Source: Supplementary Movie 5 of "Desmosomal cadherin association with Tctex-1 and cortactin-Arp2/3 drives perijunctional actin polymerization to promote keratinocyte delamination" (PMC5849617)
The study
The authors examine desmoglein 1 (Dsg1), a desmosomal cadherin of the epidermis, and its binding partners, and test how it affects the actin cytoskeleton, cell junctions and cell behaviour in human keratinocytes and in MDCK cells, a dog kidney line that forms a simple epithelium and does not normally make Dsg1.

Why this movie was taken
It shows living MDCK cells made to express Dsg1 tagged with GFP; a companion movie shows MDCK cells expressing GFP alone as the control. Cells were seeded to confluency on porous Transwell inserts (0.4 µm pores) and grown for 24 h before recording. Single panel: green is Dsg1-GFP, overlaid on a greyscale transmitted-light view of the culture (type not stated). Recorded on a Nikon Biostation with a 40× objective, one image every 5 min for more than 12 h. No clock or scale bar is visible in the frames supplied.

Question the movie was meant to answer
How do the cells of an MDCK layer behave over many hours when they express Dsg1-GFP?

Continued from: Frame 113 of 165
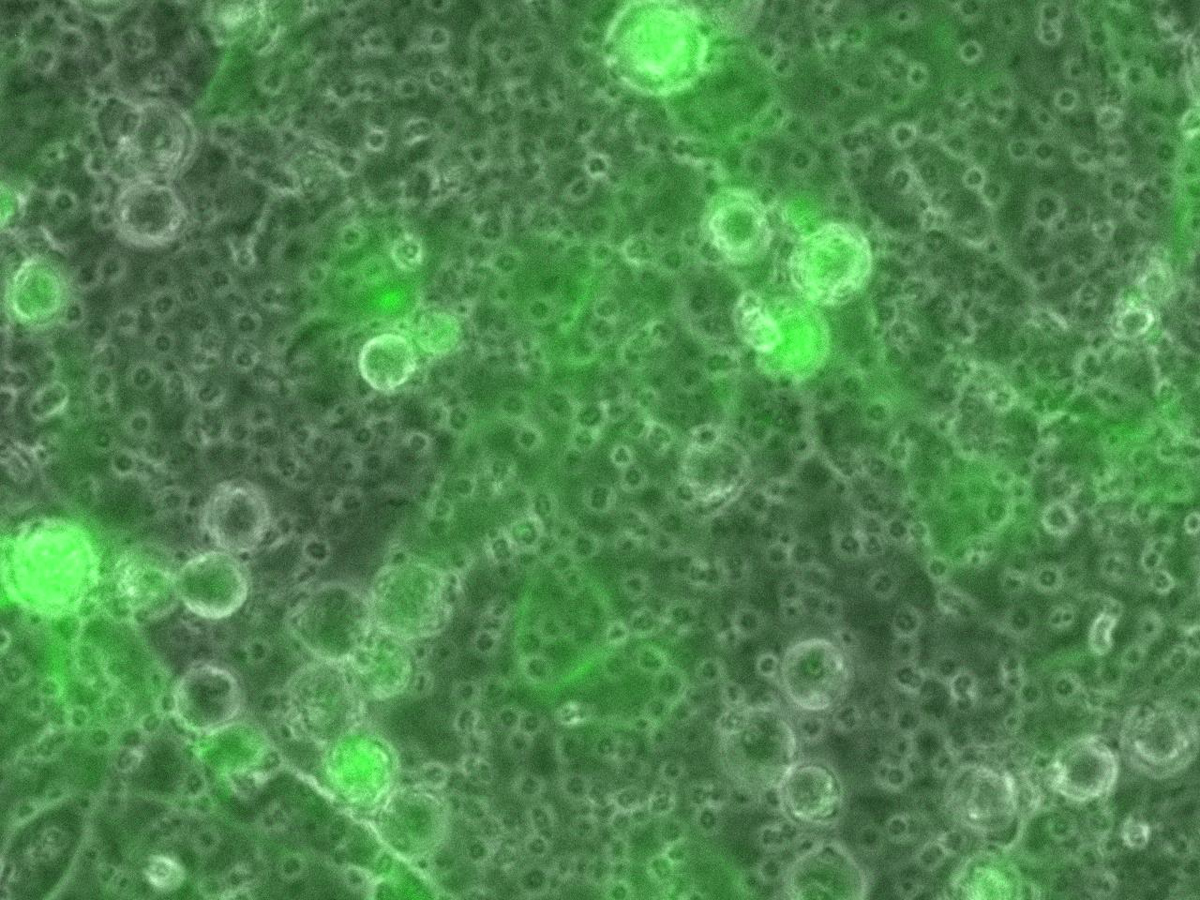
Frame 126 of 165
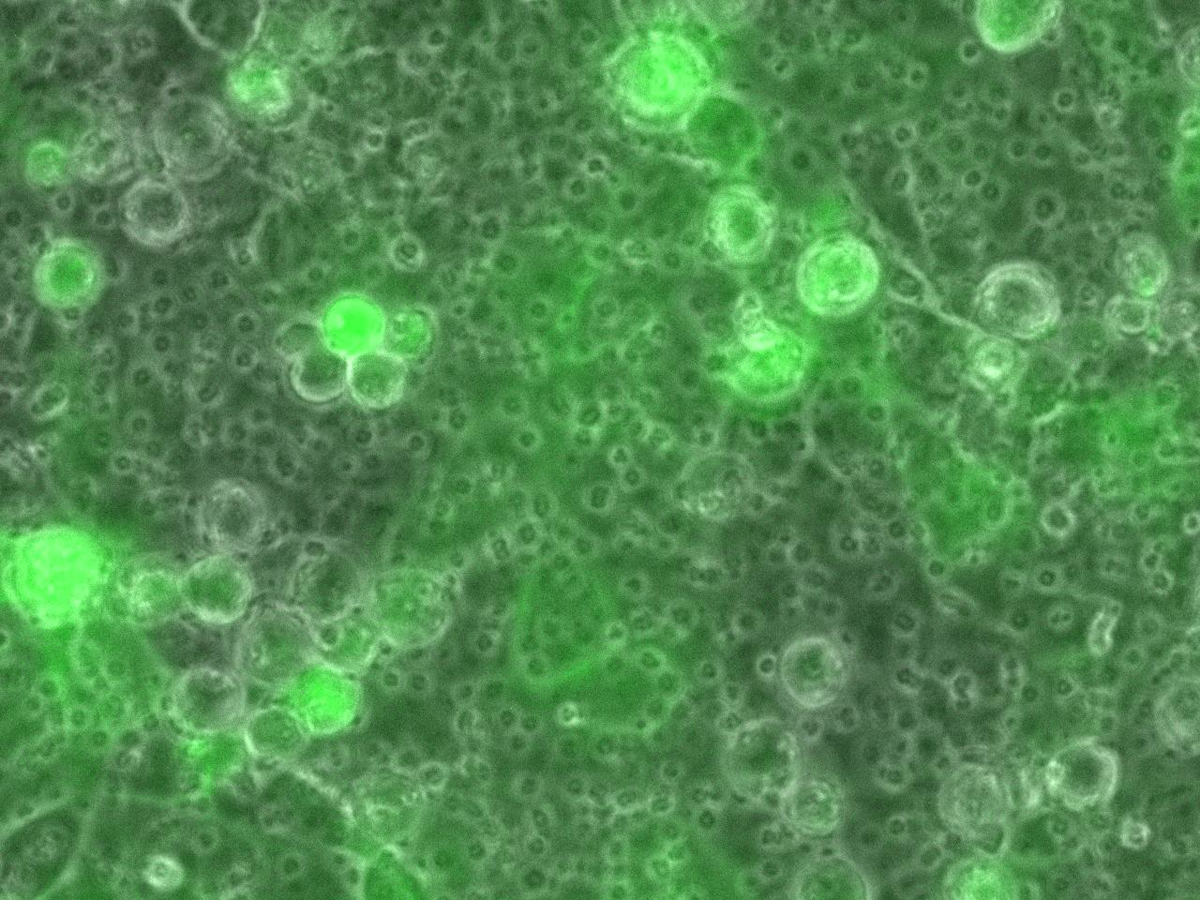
Contraction now reaches cells beside those already rounded. Toward the upper left, the diffuse Dsg1-GFP patch condenses from frames 115 to 117 and becomes a smooth, intensely labelled sphere by frame 119. This is the bright cell that had stayed spread since the start of the movie, now retracting in about 20 minutes. Two pale bodies with little Dsg1-GFP emerge beside it at the same time, so cells of very different expression again round together, consistent with shared stress or lost neighbour support.

Toward the upper right, a weakly labelled cell shows lobed edges by frame 117, stretches out on strands by frame 119 and is spherical by frame 122. A long, taut strand persists there, probably a retraction fibre or surviving junction.

In the lower-left cluster, the compact Dsg1-rich sphere shifts by about its diameter between frames 124 and 126 as the taut border beneath it fades. Tension release could explain both, though drifting is possible. The central pair still holds its junction.

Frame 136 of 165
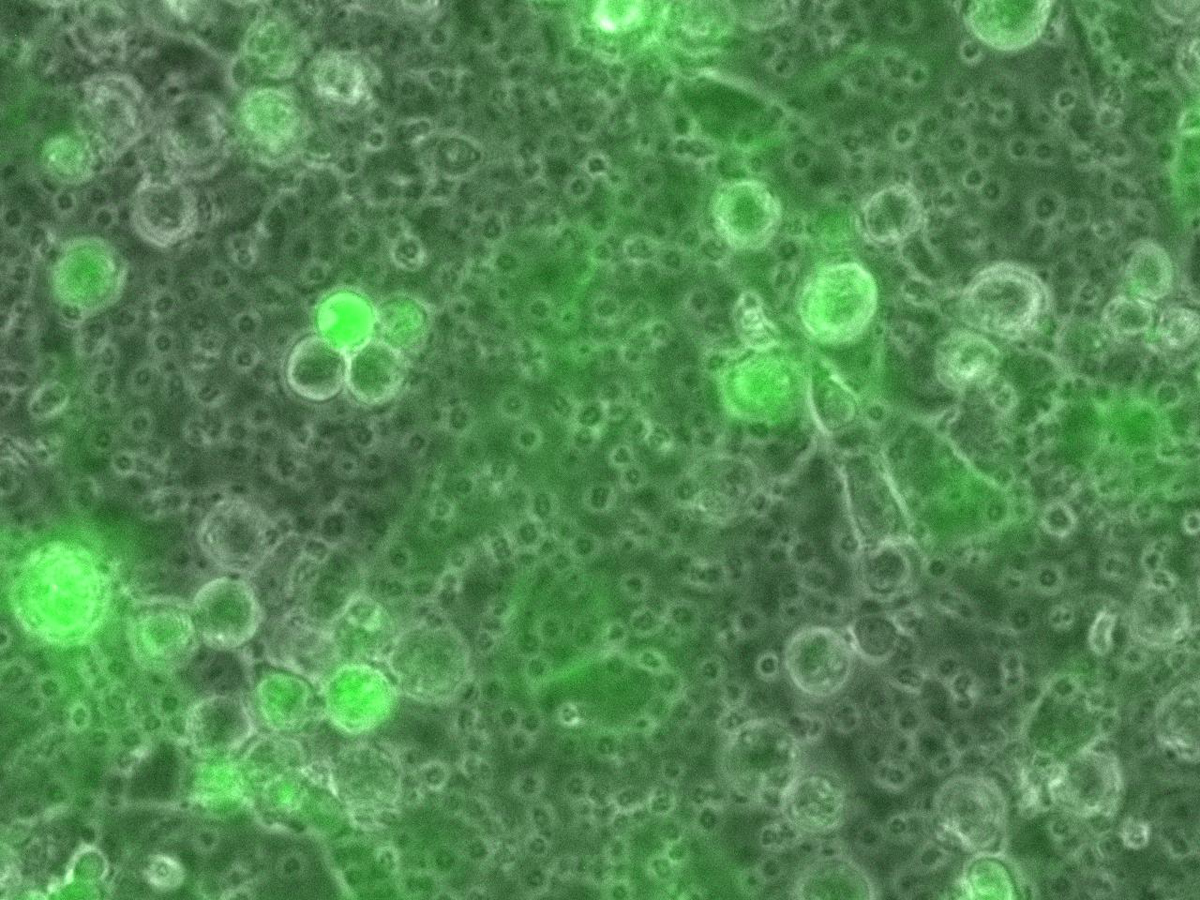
Cells still held by taut edges are now rounding. Toward the upper right, the long strand persists to frame 133, a pale sphere appears at its end by frame 134, and by frame 136 only a short remnant remains. I had read the strand as a retraction fibre or surviving junction, but it was probably the stretched margin of this retracting cell. Below it, two long strands sharpen by frame 134 and run to a new round outline by frame 136, probably another weakly labelled cell shrinking under actomyosin tension.

In the upper-left group, lobed bodies at frames 128–129 resolve into a labelled and a pale sphere by frame 131.

In the lower-left cluster, the compact Dsg1-rich sphere becomes irregular at frames 128–129, then smooths. A dimmer, labelled body beside it becomes a separate sphere by frame 136. Reversible blebbing and a displaced neighbour fit better than division, which isn't excluded.

The large loose sphere drifts toward the field's edge, while the central pair keeps its junction.

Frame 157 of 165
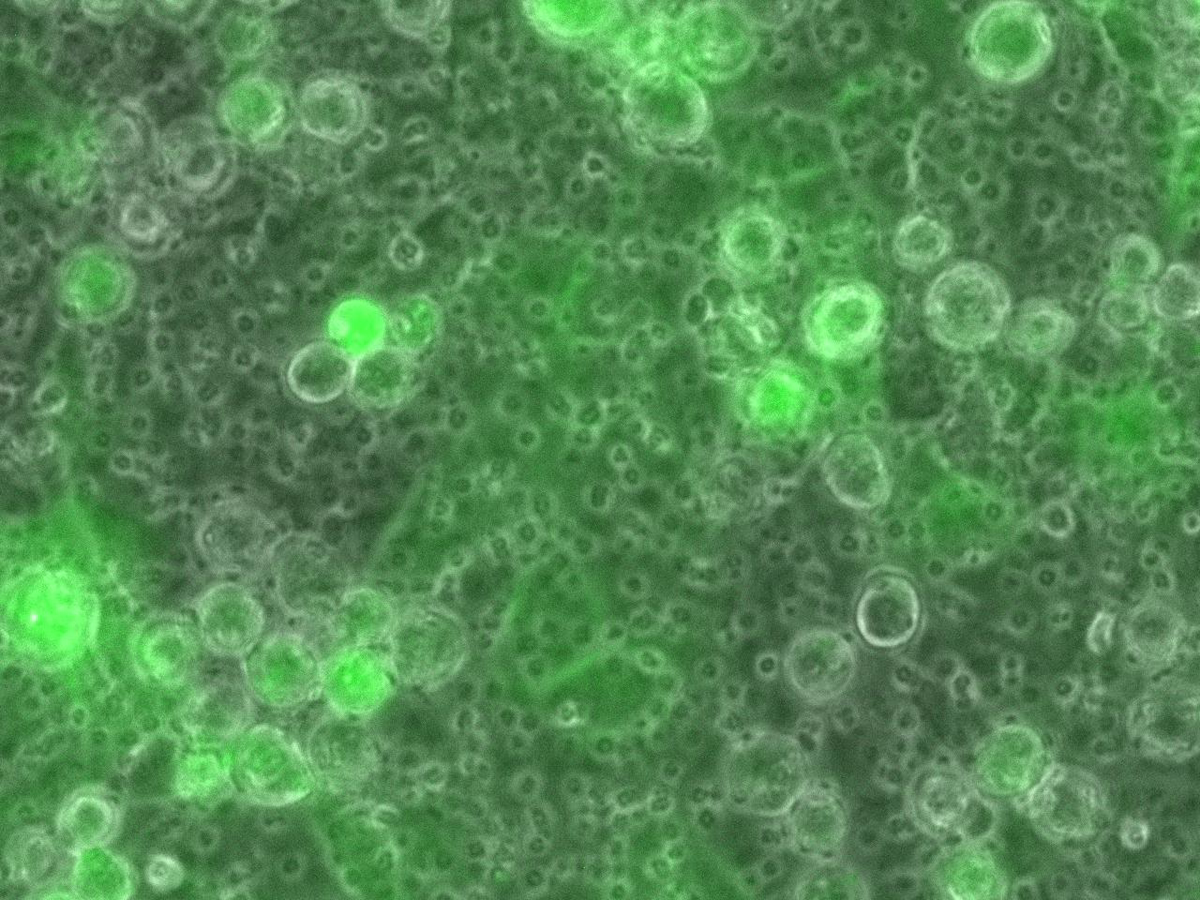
Retracting cells are now showing how they come apart. The two long strands toward the upper right swell into a chain of rounded lobes by frame 139. The upper two fuse into one smooth oval by frame 150, while the lower body separates as its own sphere. The strands were therefore probably the margins of a stretched cell still linked to a neighbour, rather than of one cell shrinking to the lower outline, as I suggested. Cortical tension on a thinning, poorly attached cell would bead it this way; fragmentation of one cell remains possible.

Toward the lower right, a spread Dsg1-expressing cell gathers into an oval by frame 143 and a sphere by 147. Near the top, irregular edges sharpen around frames 147–150, and a labelled sphere lies there by 157, probably another retraction.

A smaller labelled sphere shifts around its pale partner without respreading, as expected for loosely tethered cells. The central pair still keeps its junction, so strong contraction nearby doesn't necessarily dislodge Dsg1-expressing cells.

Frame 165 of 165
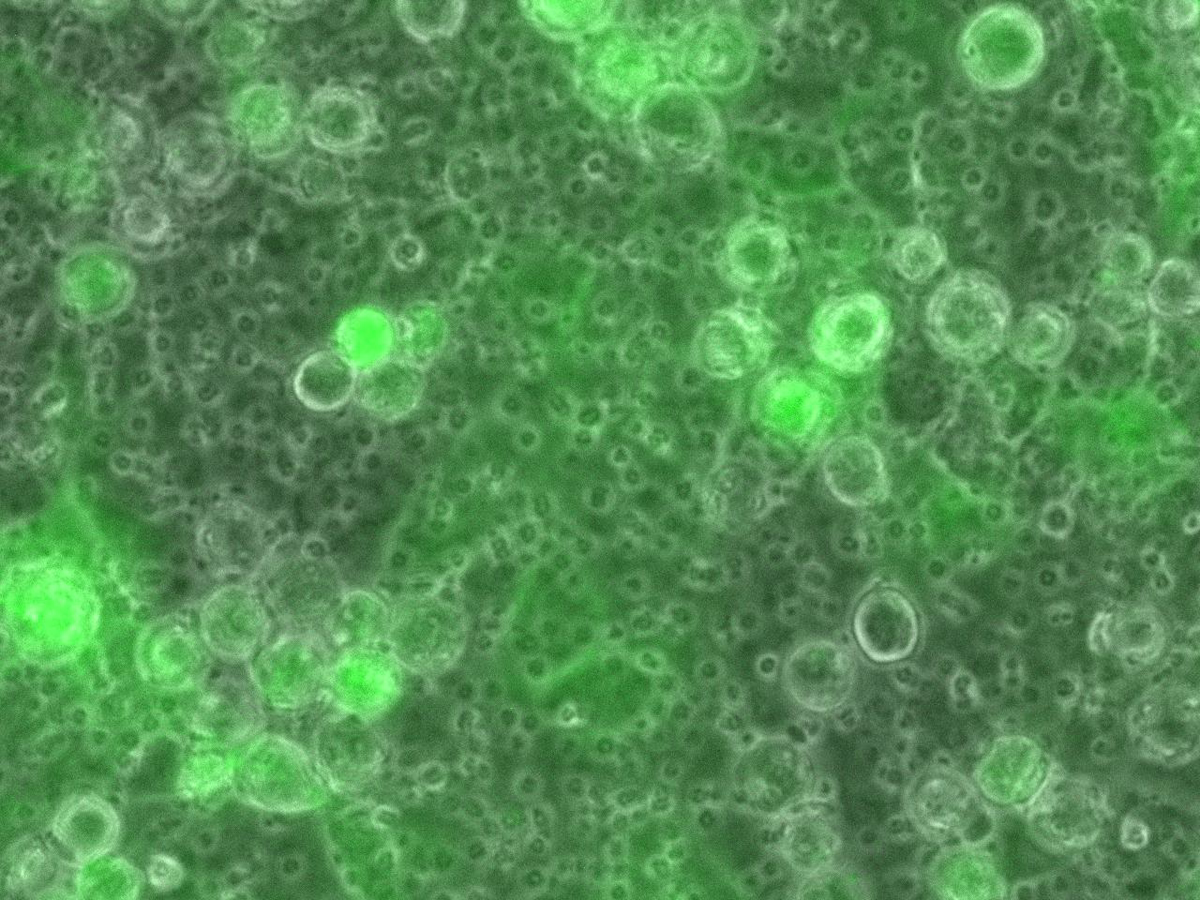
A lobed cell on the upper-right side of the central pair finishes rounding, as others did. Lying between Dsg1-rich spheres, it stays granular and irregular to frame 162, then draws into a compact body within 10 minutes and has a nearly smooth rim by frame 165. Its cortical actomyosin probably pulls the blebs back in as the last adhesions fail. Granular lobing therefore need not mean degeneration, as I suggested around frame 113. The adjacent Dsg1-rich sphere shifts away and partly back, so it is probably loosely tethered.

Elsewhere the rounded cells mostly keep their places, and none clearly respreads. The central pair ends unrounded and still joined by its shared Dsg1 border, but most of the labelled outline it began with is gone.

Over more than 12 hours, cells in this layer have retracted and rounded in patches, probably by extrusion; more than 40 round bodies are now present. In the companion layer expressing GFP alone, only about four are seen at the same time, which favours a role for Dsg1 over imaging stress alone. Weak and strong expressers rounded alike here, so neighbour effects or death may still contribute.

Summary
MDCK cells hold a sheet together through cadherin junctions coupled to actin and keratin; here they carry an added desmosomal cadherin, Dsg1-GFP. For the first 2 h 20 min the layer stays flat, with Dsg1 outlining many of its cells, while contacts slowly remodel and some borders are drawn taut. At about 2.5 h (frame 31) a round body appears above or within the layer, and by 3 h 50 min (frame 47) two more lie beside it. From about 5 h, rounding spreads to separate sites, often among neighbours. Cells draw in their edges, bleb and become spheres, probably through cortical actomyosin contraction as adhesion fails. By 13 h 40 min (frame 165) more than 40 round bodies sit over the field. Most stay near where they formed and none clearly respreads; a few drift.

The central pair stays unrounded and keeps its shared Dsg1 border to the end, but most of its outer labelled outline fades. Part of the loss of border sharpness comes from a focus step at frame 42.

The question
Largely answered. MDCK cells in this Dsg1-GFP layer progressively retract, round up and probably leave the sheet upward, while some Dsg1-expressing cells stay flat. Frames 30–31, 43–47, 57–63, 85–91 and 143–147 show individual events; frames 1, 76, 113 and 165 show their accumulation. In the GFP-alone companion, cells shift and change shape but stay spread, and only about four round bodies are seen at frame 165. That favours Dsg1 as a cause, although it is one field of each. It also fits work in keratinocytes, where onset of Dsg1 remodels cortical actin, lowers tension at E-cadherin contacts and promotes delamination from the basal layer (PMC9171019). Extrusion fits best: at one site, labelled neighbours extend toward the place their rounded neighbours left, from about frame 66. Elsewhere, the area once tiled by weakly labelled cells stays dark, so closure there isn't shown. Height and viability aren't visible, so death and mitotic rounding remain possible for individual cells.

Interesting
1. Cells with little visible Dsg1-GFP round beside strong expressers, sometimes before them (frames 58–66, 76, 91, 126). Lost neighbour support or tension may spread departure; undetected Dsg1 could also explain it, and shared imaging stress is less likely given the quiet control. Moderately sure of the clustering, unsure of the cause. Test: mosaic layers with a separate marker for non-expressing cells, mapping events against distance from expressers, with matched light dose in GFP controls.

2. Lobed, granular cells can become smooth again (frames 79–91, 162–165), suggesting reversible blebbing by living cells. Fairly sure of the shape change, less of viability. Test: membrane-integrity dye, a caspase reporter, and replating shed cells.

3. Some Dsg1-expressing cells stay flat. The central pair and the lower cells each keep one straight, labelled shared border to the end, while outlines facing changed surroundings fade. A border may keep its Dsg1 only where both partners stay in the layer. Speculative, since focus and bleaching could explain some fading. Test: confocal z-stacks with E-cadherin and myosin reporters, plus FRAP at Dsg1 borders.

